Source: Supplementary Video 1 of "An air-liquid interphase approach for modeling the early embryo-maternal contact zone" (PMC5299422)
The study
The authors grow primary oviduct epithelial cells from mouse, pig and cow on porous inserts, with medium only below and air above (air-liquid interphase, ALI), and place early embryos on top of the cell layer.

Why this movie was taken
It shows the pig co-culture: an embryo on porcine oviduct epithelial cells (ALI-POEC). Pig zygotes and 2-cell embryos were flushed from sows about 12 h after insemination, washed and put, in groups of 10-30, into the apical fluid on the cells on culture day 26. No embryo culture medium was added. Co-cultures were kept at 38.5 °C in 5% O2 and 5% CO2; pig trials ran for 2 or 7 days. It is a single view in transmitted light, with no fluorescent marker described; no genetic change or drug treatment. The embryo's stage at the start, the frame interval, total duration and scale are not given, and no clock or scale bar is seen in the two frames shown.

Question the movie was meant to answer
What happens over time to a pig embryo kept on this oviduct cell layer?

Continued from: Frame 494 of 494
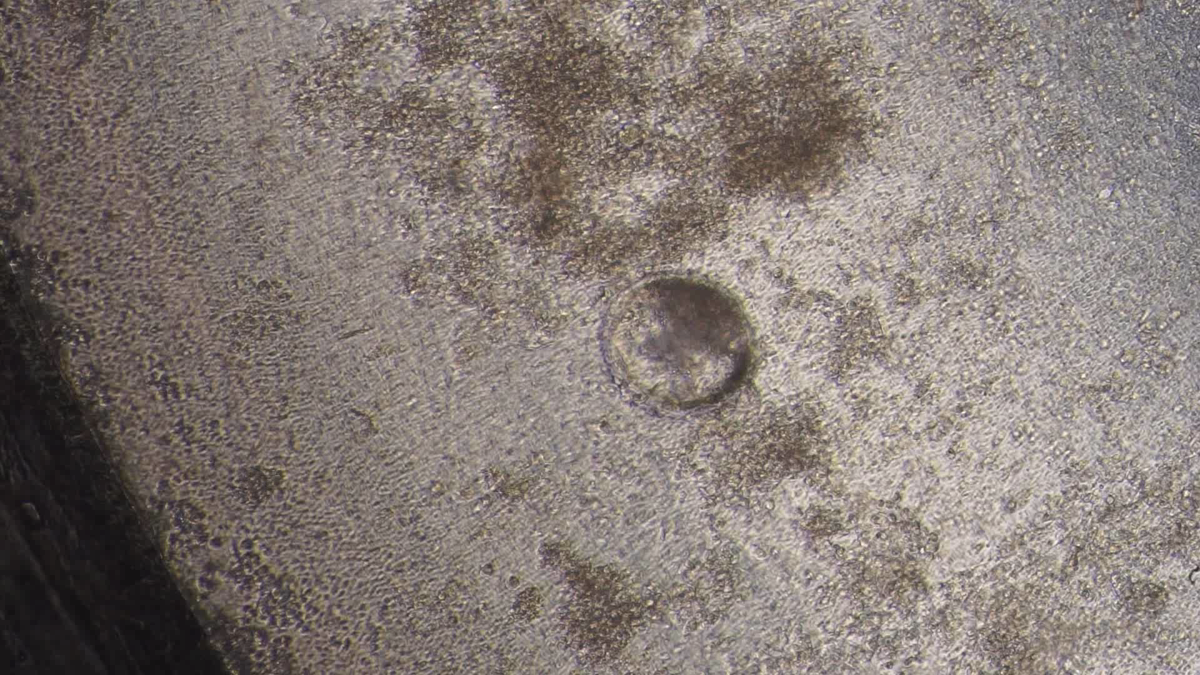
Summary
In this culture, polarised oviduct epithelial cells are meant to replace embryo medium. Their secretory cells supply the apical film, and any ciliated cells would stir it. A pig embryo sits in that film, enclosed by its zona pellucida; stored lipid darkens it and hides cell borders.

The dark, lipid-rich mass crosses the embryo in one direction. It starts near the middle, slightly toward one flank, and ends against the flank facing the densest raised patch of epithelium, a shift of about 15% of the embryo's width. It moves fastest between frames 300 and 349 and almost stops by the end. A clear, mottled region widens behind it, most quickly after about frame 280. Between about frames 114 and 136 the whole embryo is nudged by about 1% of its width, and its contents swivel slightly. A ring-like body is distinct from about frame 312, still visible at 406, and lost among other grains by 457.

Throughout, the zona stays intact without clear expansion, the epithelium stays continuous and the embryo keeps its place. The epithelium's surface is active: a small cell clump near the insert's rim turns clockwise through about one full turn, and granules far from the embryo follow curved paths. Real elapsed time is unknown.

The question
The movie answers the question partly. The embryo stays intact on a continuous epithelium while its contents move to one pole and a clear region opens opposite (compare frames 1, 181, 300, 349 and 494). I see no cleavage, hatching or obvious breakdown. The clear region could be an early blastocyst cavity, but no thin outer cell layer or zona stretching confirms it.

The movement alone does not prove that the embryo is alive, because rolling could turn a living or a dead embryo. Nor does the lack of visible division show arrest: the stage and frame interval are unknown, and lipid could conceal new borders. One embryo without a comparison culture also cannot show that the epithelium supports development. In the related cattle system, embryos do reach the blastocyst stage on such cells without embryo medium, though less often than in standard culture (PMC5702211).

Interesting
First, the dark mass moves one way and the clear region grows steadily (frames 1 to 494). An early cavity beside a cell cluster, lipid gathering at one pole, or slow rolling could each do this. The crescent also creeps 25 to 30 degrees round the margin, so it is not a fixed shading mark. Confidence in any one reading is low. Focal stacks with nuclear, membrane and lipid dyes, and beads stuck to the zona, would separate them.

Second, a clump turns steadily in place while the raised patches near the embryo do not (frames 1 to 494). Cilia, on the clump or beneath it, are a plausible motor; collective crawling of its cells is another. Confidence in cilia is low to moderate. Fast imaging and a ciliary inhibitor would test it.

Third, the embryo shows no net transport although granules move elsewhere. Zona adhesion, the shallow film, or sparse or uncoordinated cilia beneath it could hold it there; confidence in the cause is low. Zona-sized beads, gentle flow and staining for cilia would test these.

